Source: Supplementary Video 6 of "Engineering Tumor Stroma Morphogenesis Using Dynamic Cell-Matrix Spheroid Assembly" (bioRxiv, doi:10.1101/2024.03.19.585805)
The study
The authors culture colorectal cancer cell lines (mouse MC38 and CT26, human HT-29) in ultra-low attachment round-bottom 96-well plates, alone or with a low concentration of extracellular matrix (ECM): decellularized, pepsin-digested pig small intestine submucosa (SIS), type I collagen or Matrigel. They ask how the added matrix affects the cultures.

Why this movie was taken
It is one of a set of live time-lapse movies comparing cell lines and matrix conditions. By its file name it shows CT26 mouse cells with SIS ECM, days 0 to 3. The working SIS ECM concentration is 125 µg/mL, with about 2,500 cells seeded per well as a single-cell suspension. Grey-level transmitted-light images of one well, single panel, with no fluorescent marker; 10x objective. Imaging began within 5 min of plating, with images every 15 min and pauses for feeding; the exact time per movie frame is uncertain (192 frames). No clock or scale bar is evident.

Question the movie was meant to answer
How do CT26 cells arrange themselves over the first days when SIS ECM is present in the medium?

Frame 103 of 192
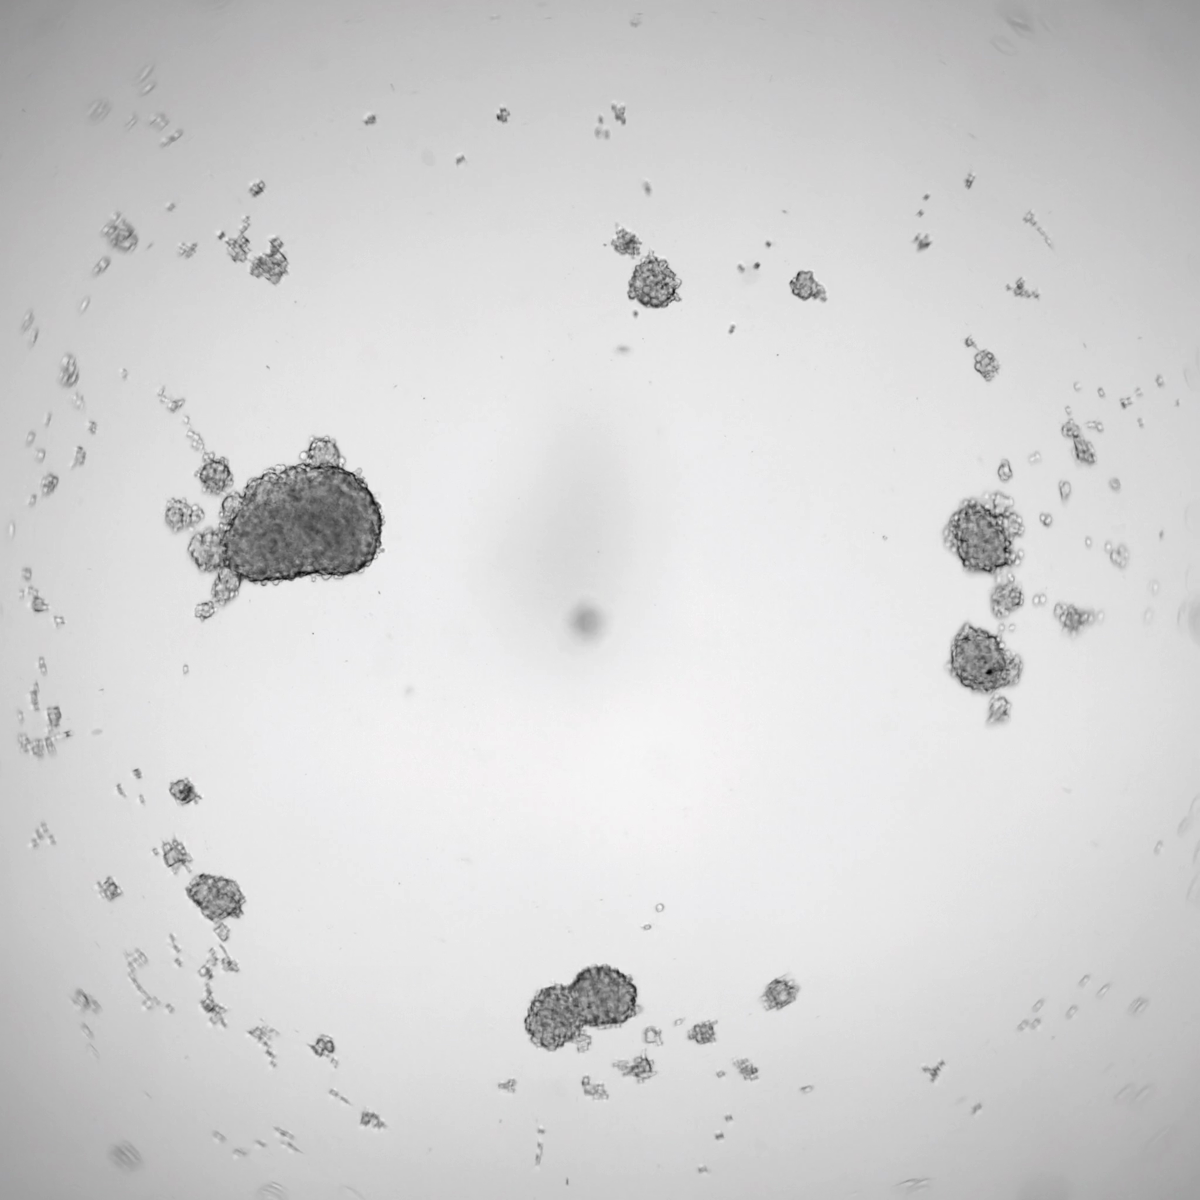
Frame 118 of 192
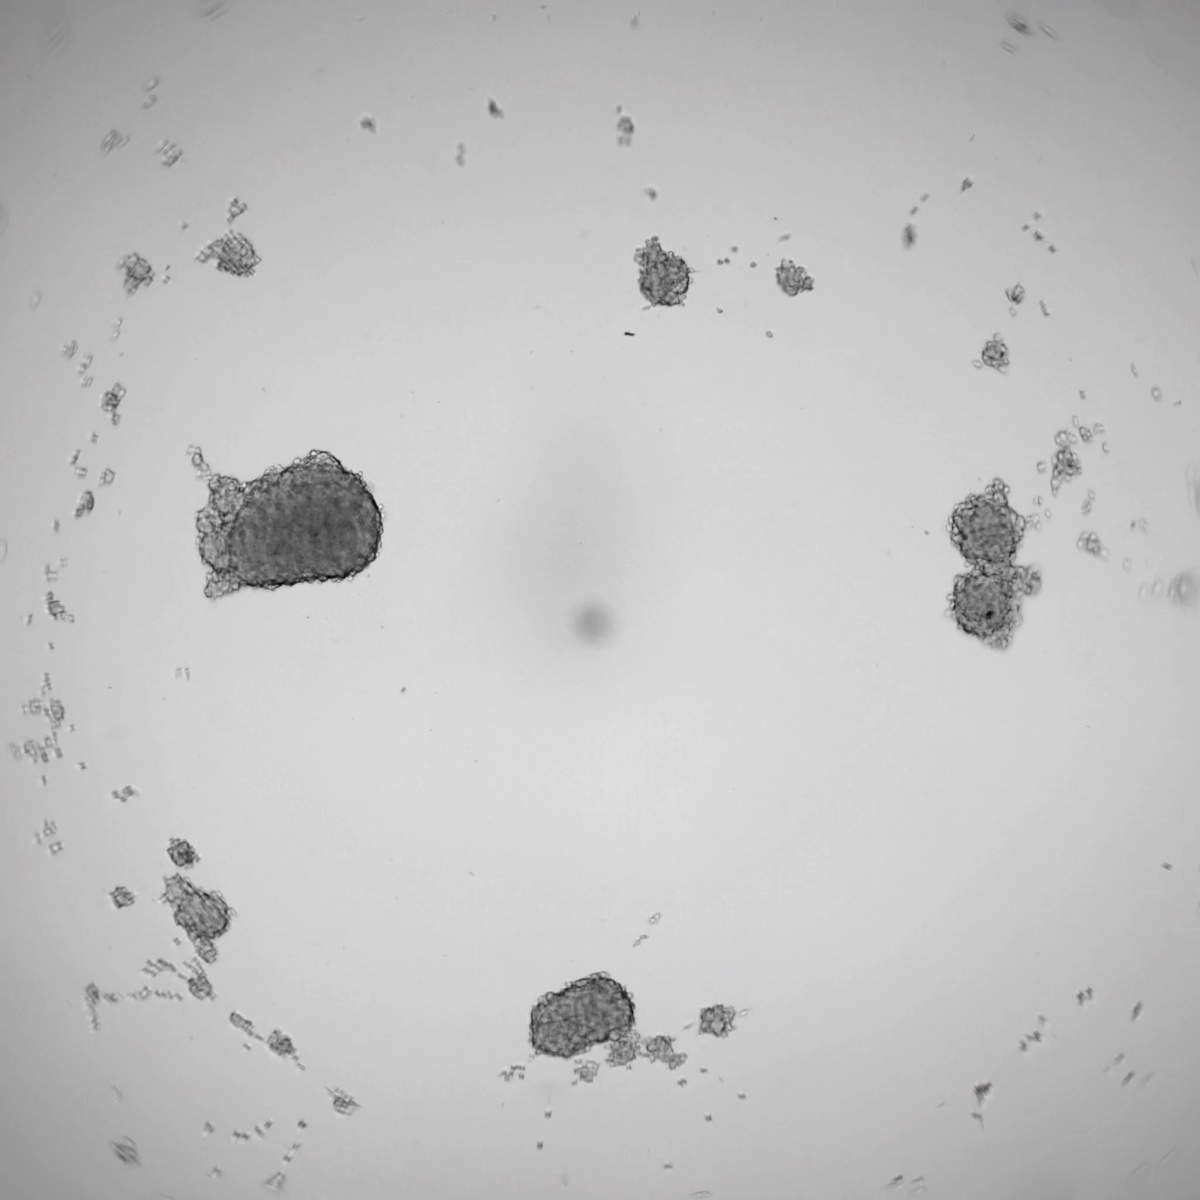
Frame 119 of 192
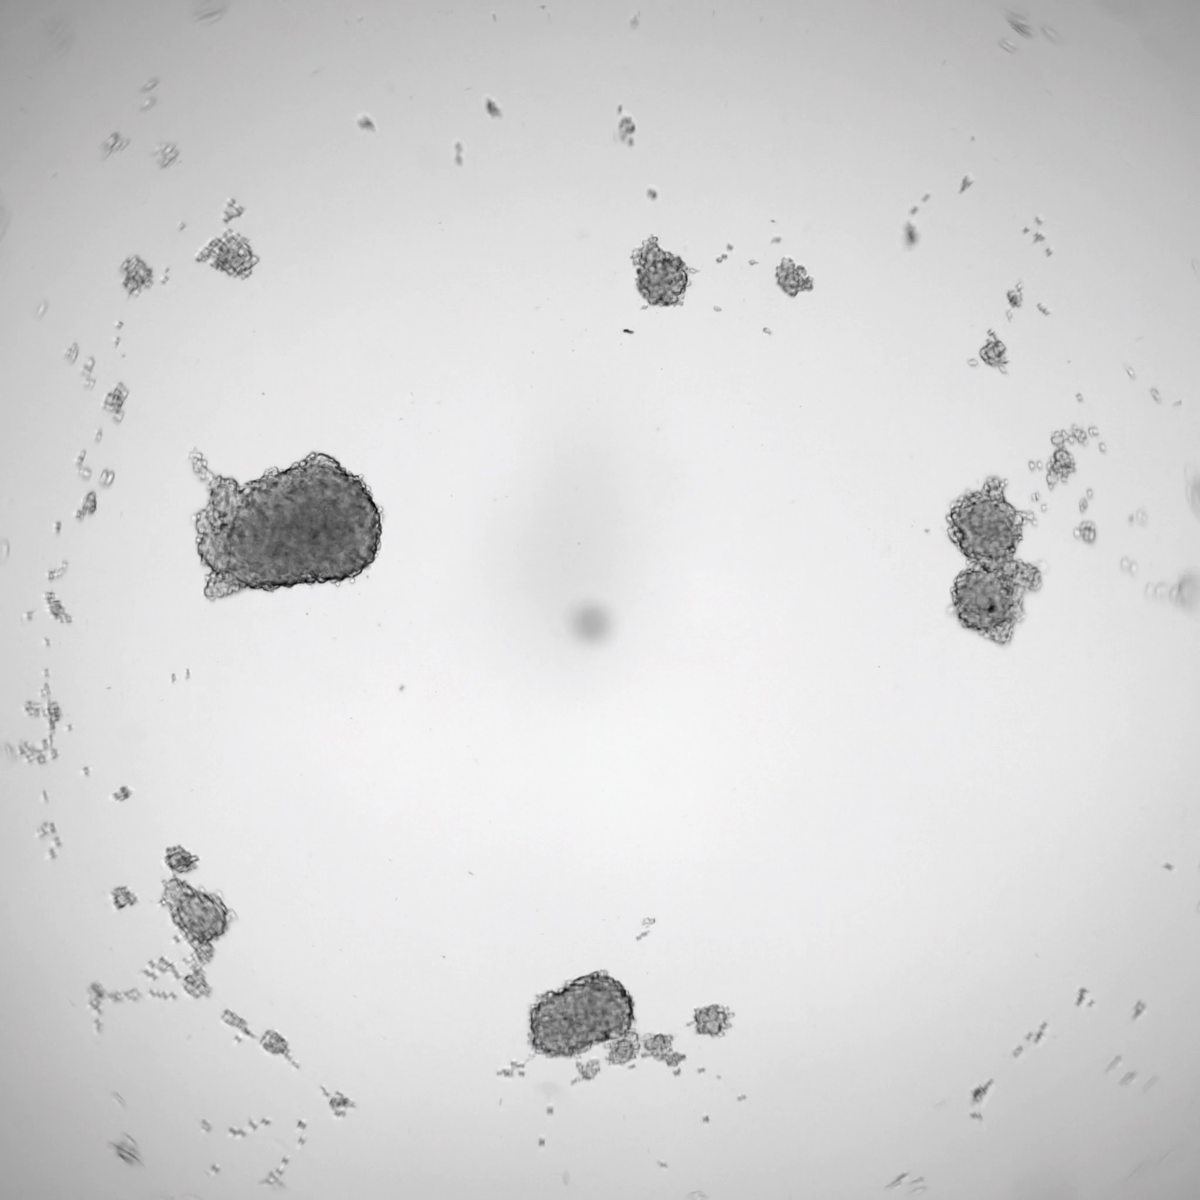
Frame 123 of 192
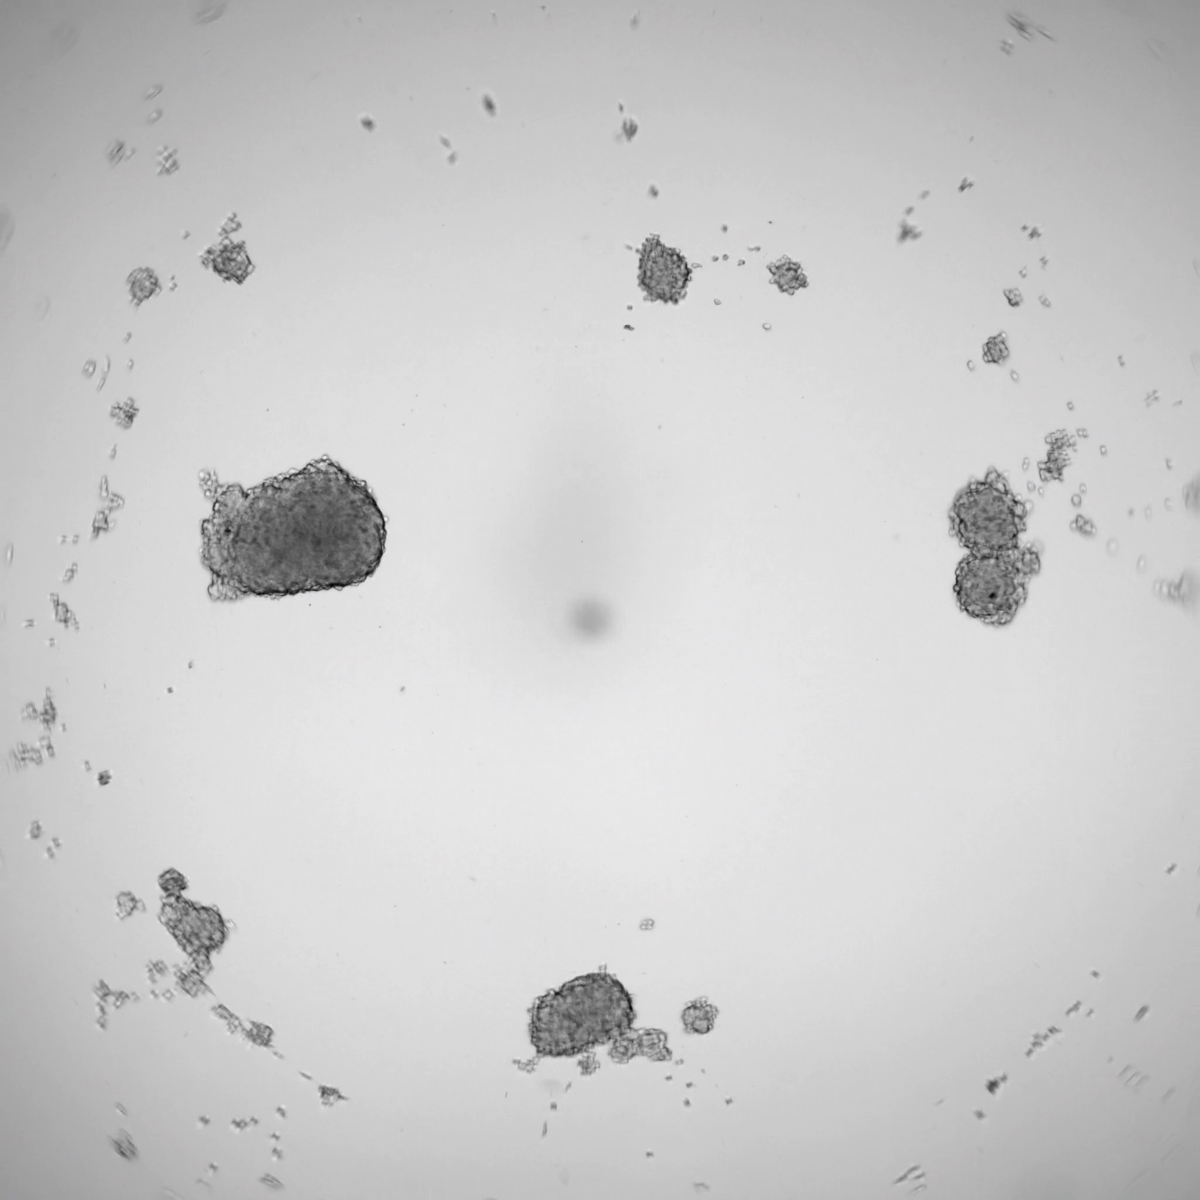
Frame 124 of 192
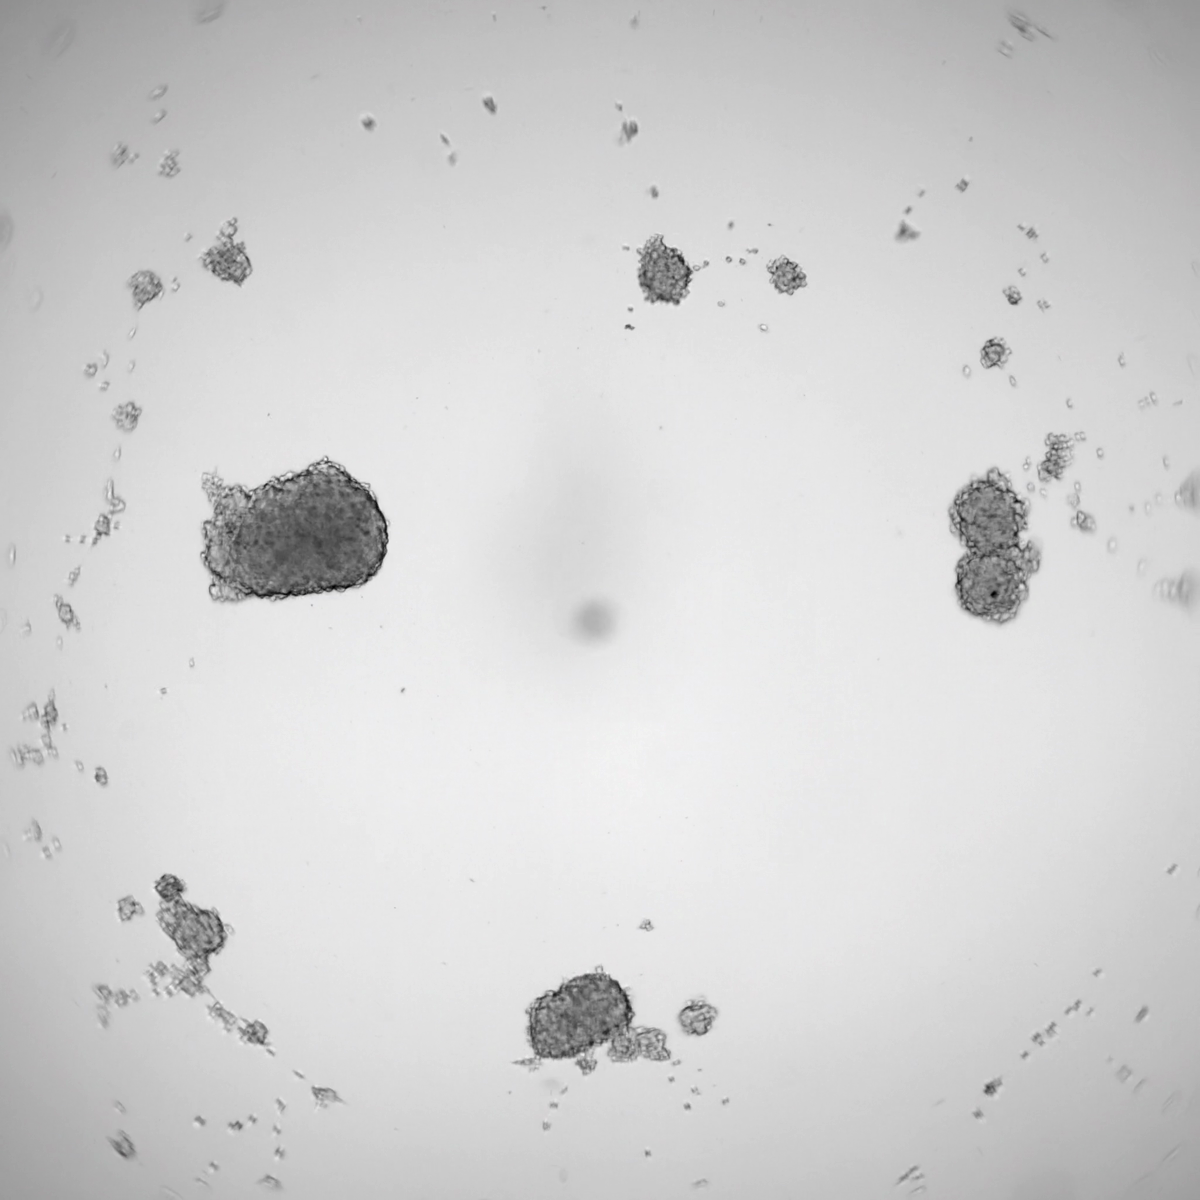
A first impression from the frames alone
A small clump abruptly reverses direction, as if released from a tug-of-war. Seen: this clump creeps slowly up the ring toward the large mass until about frame 82 and hardly moves to frame 93. By frame 99 it has stepped clearly the other way, then keeps travelling to the lower-flank tissue and docks by about frame 123. Before the step, a loose line of small groups lay between it and the large mass; afterwards the nearest of these stay with the large mass. Inference: a strand on one side probably failed or slackened, letting the opposite strand win. That would be a discrete force-balance event the notes record only as a final docking.

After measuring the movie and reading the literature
A held clump lets go and reverses
In one well, a small clump of cancer cells crept one way, sat still for about 13 images, then ran the opposite way, and two tiny specks in front of it moved with it, as if it had been let go and drawn in from that side.

What cannot be shown comes first. No matrix strand is visible, nothing was cut, and the one check for recoil on the upper side was negative. The event is a single clump in a single well.

The event itself is real. A small clump with a dark inclusion crept toward the large mass until about frame 79, stood still for frames 81-93, then ran the other way at about 7 px/frame for 6 frames, nearly paused, and joined the lower tissue at about frames 120-124. The best breakpoint is frame 93 (0.0 to 7.4 px/frame). It is not a one-frame jump. The field as a whole does not move with it, and groups above keep going up.

The most informative evidence is on the lower side. Two of two subcellular specks between clump and lower group moved down with the clump. One changed from 0.8 to 5.5 px/frame at the same time; the other, nearer the lower group and seen only from frame 95, moved at about 4.5. The lower group itself went from about 0.1 to 2.0. This gradient is what shortening material between clump and group would give, and it argues against a clump hauling itself along, though pushing is not excluded.

What changed at frame 93 is untested. In favour of an upper link failing, the gap to the one speck above had grown from 30 to 67 px while the clump stood still, and one cell left the upper edge at frames 91-92. Against it, that speck and the groups above did not recoil, and the run was steady. The lower group, lower tissue and one loose pair also sped up slightly, which fits a stronger pull from below or, weakly, local flow. I give release of a held clump about 50%, with a failed upper strand or contact about 20%; stronger lower pull 25%; crawling 20%.

Three viewed stall-then-run events occur in two SIS wells. Automated candidates were 10/131 and 9/76 tracks with SIS, 1/122 and 1/243 with collagen, 0/30 with Matrigel, but the rule was set afterwards and 18 of 21 candidates were not viewed. Plain reversals did not separate conditions. I make no claim about SIS in general.

Fig. 3, the passages read and the video legends report motion to the well centre and propose a connecting ECM mesh, but no reversal or release. The nearest paper opened, PMC3972096, describes long-range tension through collagen merging epithelial structures. PMC6414652, known only from its abstract opening, reports stretch, adhesion failure and recoil in single cells. What remains is one multicellular case of a known kind.

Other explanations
Lower pull became stronger, nothing released above (about 25%). For: the lower group (0.1 to 2.0 px/frame) and lower tissue (0.7 to 1.5) also sped up downward, and the lower group was merging with loose cells at f93-95. Against: the clump moved first and fastest.
Active crawling of the clump (about 20%). For: steady speed, protruding surface cells. Against: a crawler pulling on matrix ahead should draw the speck toward itself or leave it still. Pushing of specks is not excluded.
Local flow or plate movement (about 4%). For: pair B and lower tissue share a small downward speed-up; Methods suspect plate movement affects assembly. Against: global displacement unchanged, pair A nearly still, upper groups continue upward.
Tracking error or missing frames (<1%): followed by eye frame by frame.

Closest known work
Nearest opened: PMC3972096 (passages): breast cells pull collagen, tension is transmitted over a long range and lets epithelial structures merge. Same: matrix-mediated drawing together. Left as new: a stalled clump that reverses and joins a different mass, in a dilute ECM culture.
Nearest in content but NOT opened (abstract opening in search): PMC6414652, single cells stretch fibres, adhesion failure triggers sudden matrix recoil and rapid migration. It already covers stretch-and-release; differs in single cells and synthetic fibres.
PMC8358442 (passages opened): ovarian spheroids coalesce in suspension; no tether mechanics in passages read.
PMC9424768 (not opened): traction-based communication directs migration of airway muscle cells.
PMC11188064: PMC record of the source preprint, which I read by DOI: proposes a connecting mesh, no release.

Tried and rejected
Global drift, flow and feeding disturbance: not supported by tile displacements. One-frame jump: absent. Upper-side recoil: looked for, not found. Clump shape and inclusion angle: too noisy to use. Reversal count did not separate conditions: 14/91 tracks here, 10/59 MC38+SIS, 13/193 CT26+collagen; reversals alone are therefore not special. Stall-then-run counts are post hoc and mostly unviewed. Micrometres not given: the Fig. 3 scale bar implies a field near 3.3 mm, larger than I would expect at 10x (inference). My first draft said the lower tissue had no matching speed-up; rereading a check, it has a small one, and the probability of release was lowered.

